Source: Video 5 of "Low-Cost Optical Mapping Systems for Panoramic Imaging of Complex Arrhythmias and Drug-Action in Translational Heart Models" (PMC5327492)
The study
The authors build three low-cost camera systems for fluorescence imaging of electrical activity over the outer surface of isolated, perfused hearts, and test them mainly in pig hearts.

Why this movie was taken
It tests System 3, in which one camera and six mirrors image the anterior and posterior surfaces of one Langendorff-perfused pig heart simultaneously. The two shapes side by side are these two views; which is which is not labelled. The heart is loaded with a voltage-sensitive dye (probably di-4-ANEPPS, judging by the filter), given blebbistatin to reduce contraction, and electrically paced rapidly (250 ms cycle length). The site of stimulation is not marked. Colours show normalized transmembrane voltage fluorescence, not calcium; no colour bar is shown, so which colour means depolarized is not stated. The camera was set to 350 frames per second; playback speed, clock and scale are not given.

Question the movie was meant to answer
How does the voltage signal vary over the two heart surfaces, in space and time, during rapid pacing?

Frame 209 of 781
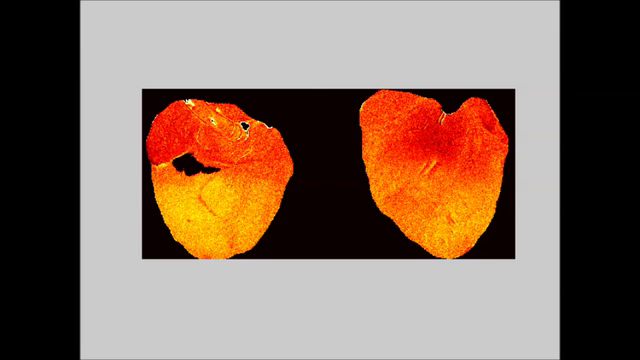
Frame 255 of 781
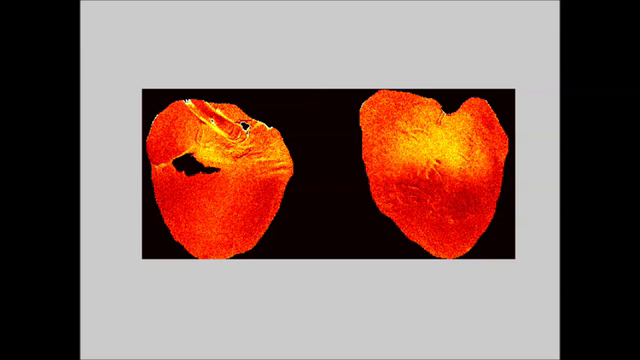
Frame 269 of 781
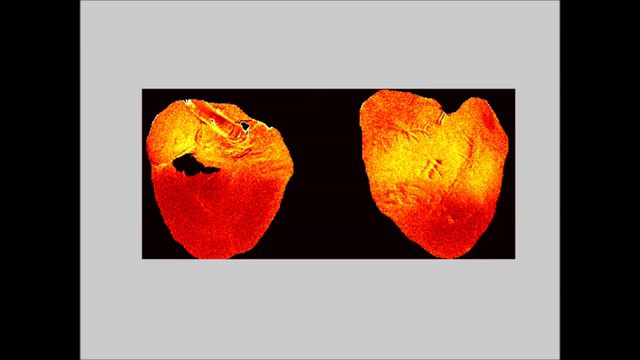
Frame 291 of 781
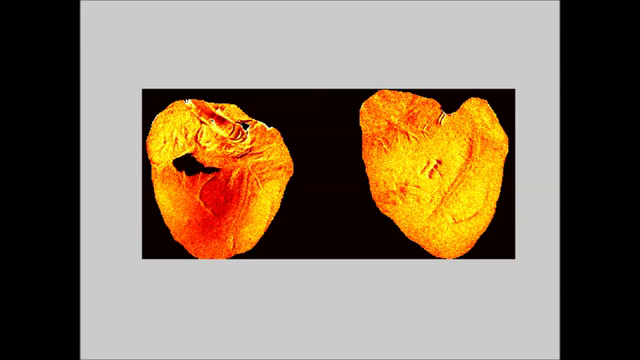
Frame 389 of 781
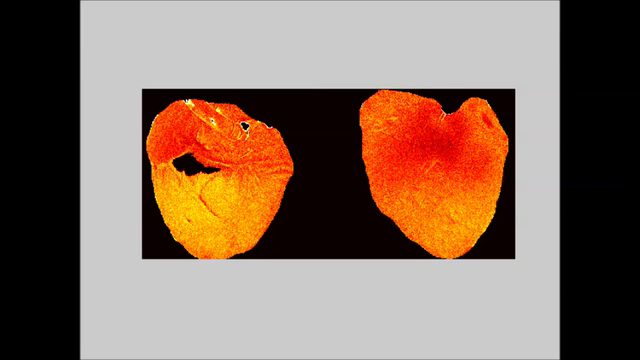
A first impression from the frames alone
Atrial onset follows the notch upstroke too soon to be easily explained by backward AV-nodal conduction of that same beat. Frames: basal atrial signal begins near 246-255, about 25 frames after the notch upstroke near 223, while the tube-bearing ventricle is still falling to rest and has no visible front. At 175 frames per 250 ms this is roughly 35 ms. The possible start near 773, after the notch upstroke near 752, has a similar delay. Established knowledge: the AV node conducts slowly, and more slowly at short cycles. Inference: the atrium may be answering the previous ventricular beat (roughly 285 ms delay), being captured more directly near the notch or septum, using a bypass route, or firing from its own focus. Counting from the wrong ventricular beat would change the whole conduction-ratio reading.

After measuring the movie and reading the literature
Upper chambers probably answer the previous paced beat
In one rapidly paced pig heart, three atrial beats started only 24-76 ms after a paced ventricular beat, yet another heart from the study, paced more slowly, needs about 200 ms for that backward trip, so the atria are probably answering the beat before.

The first reader noticed that tissue above the groove lights up too soon after the paced upstroke at the notch for ordinary backward conduction through the AV node. The observation is real. Fig. 8 identifies the left view as posterior, with atria above the groove. They give plateau-shaped signals that spread coherently and do not follow the ventricle below. In this one movie, three atrial onsets come 24, 76 and 29 ms after the nearest notch upstroke; the third is cut off by the end of the file. Two of five paced beats have no atrial rise right after them.

The parent beat cannot be decided inside this movie, and no electrogram or pacing stop is available. Counting from the nearest beat or the one before gives the same 3:2 ratio and the same 50 ms lengthening. Another heart supplies a scale. In Video 1, paced at 400 ms, the atria follow five of five beats, about 200 ms after the ventricular base and 215 ms after the stimulation site in the four beats so timed. Faster pacing should lengthen nodal delay (established knowledge). So 24-29 ms is implausible for nodal conduction, while 274, 324, blocked, 284 ms fits retrograde Wenckebach conduction lasting longer than the cycle. I infer this; it is not shown.

Direct capture near the notch is unlikely: anterior atrial areas beside it activate 42-54 ms after the posterior-medial atrium in two of two beats. A same-beat crossing at the posterior groove is contradicted too, because ventricle there activates 76 and 27 ms after the atrium. A septal bypass is out of view and remains possible.

The serious rival is a focus near the AV junction. Two atrial intervals sum to 758 ms, near three cycles, but miss exact locking by 9 ms, and a ventricular control shows that the file edge does not cause this. In fibrillation this heart's atria beat at 329 and 583 ms in the same order. However, the System 1 heart, which follows pacing 1:1, also shows irregular atrial beats in fibrillation (471 and 262-281 ms), so such irregularity does not by itself favour a focus.

The paper reports no atrial timing; its Fig. 4 stops at 75 ms. Retrograde Wenckebach under ventricular pacing is known in patients. This is a likely new instance of known behaviour, useful mainly as a warning: the nearest preceding ventricular beat need not be the parent.

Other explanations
Independent junctional, septal or low-atrial focus (0.20). For: 9 ms locking mismatch; same sequence at 329 and 583 ms intervals in VF (2 intervals, Video 6). Against: the sum of intervals is close to three cycles; the System 1 heart, 1:1 at 400 ms pacing, shows equally irregular atrial beats in VF (471, 262, 266, 281, 277 ms, Video 2), with the same right-to-left order, so irregular atrial firing in VF also occurs where backward following of pacing is shown. A focus at 260-280 ms would not permit 1:1 capture at 400 ms, unless it arose only in VF.
Same-beat conduction by a bypass or fast route (0.08). For: identical 3:2 arithmetic. Against: 50 ms lengthening and block are unlike a typical bypass; posterior ventricle activates after the atrium in 2 of 2 beats, excluding a same-beat crossing at that part of the groove. A septal tract is out of view and not excluded.
AV-nodal echo or mixed parentage (0.07). Cannot be tested here.
Direct atrial capture near the notch (0.02). Against: anterior atrial areas beside it activate 42-54 ms later than the posterior-medial atrium, 2 of 2 beats.
Sinus rhythm (0.02). Against: 300/459 ms versus about 800 ms in Fig. 8.
Bleed-through, motion or display artefact (0.01). Against: low correlation, plateau-shaped signals, coherent spread.

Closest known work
PMC10884384 (opened), the nearest: in a patient, ventricular pacing at 500 ms repeatedly gives VA Wenckebach with lengthening VA interval and shortening A-A interval. Same: the phenomenon. Different: human intracardiac electrograms, slower pacing, dual nodal pathways; the atrial sequence changes. Left as new: an optical view in an isolated pig heart, with inferred VA time longer than the pacing cycle.
PMC10154624 (opened by keyword only): optical mapping of AV-nodal delay in rabbit; no match for retrograde or ventricular pacing.
PMC13544948 (search abstract only): 3:2 and other VA ratios are known in nodal re-entry.
PMC7252768 (search abstract only): VA conduction during ventricular pacing in device patients.
PMC5327492 (source, opened): contains the movies, does not report this.
Ten searches of open titles and abstracts found no pig example; this does not show that none exists.

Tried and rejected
Template alignment of the truncated third and initial atrial beats: third is 532 frames after the first in the medial atrium (fit 0.999), but other regions gave poor or inconsistent shifts. The frame-1 beat is 336-342 frames before the first, or about 496-548 before the second, depending on template and region: too loose to count as a second locked group.
File-edge effect as the cause of the 9 ms excess: rejected, ventricular control shows none.
The medial region near the tube (SD 21 frames) and upper-right region (SD 3) were too noisy. The large 85 ms groove delay in my first draft mixed two criteria; with one criterion it is 76 and 27 ms.
VF movies (Videos 2, 6) cannot identify a parent beat. Regions c1_atr and c4_atr in Video 1 were continuous with ventricular activation and not used.

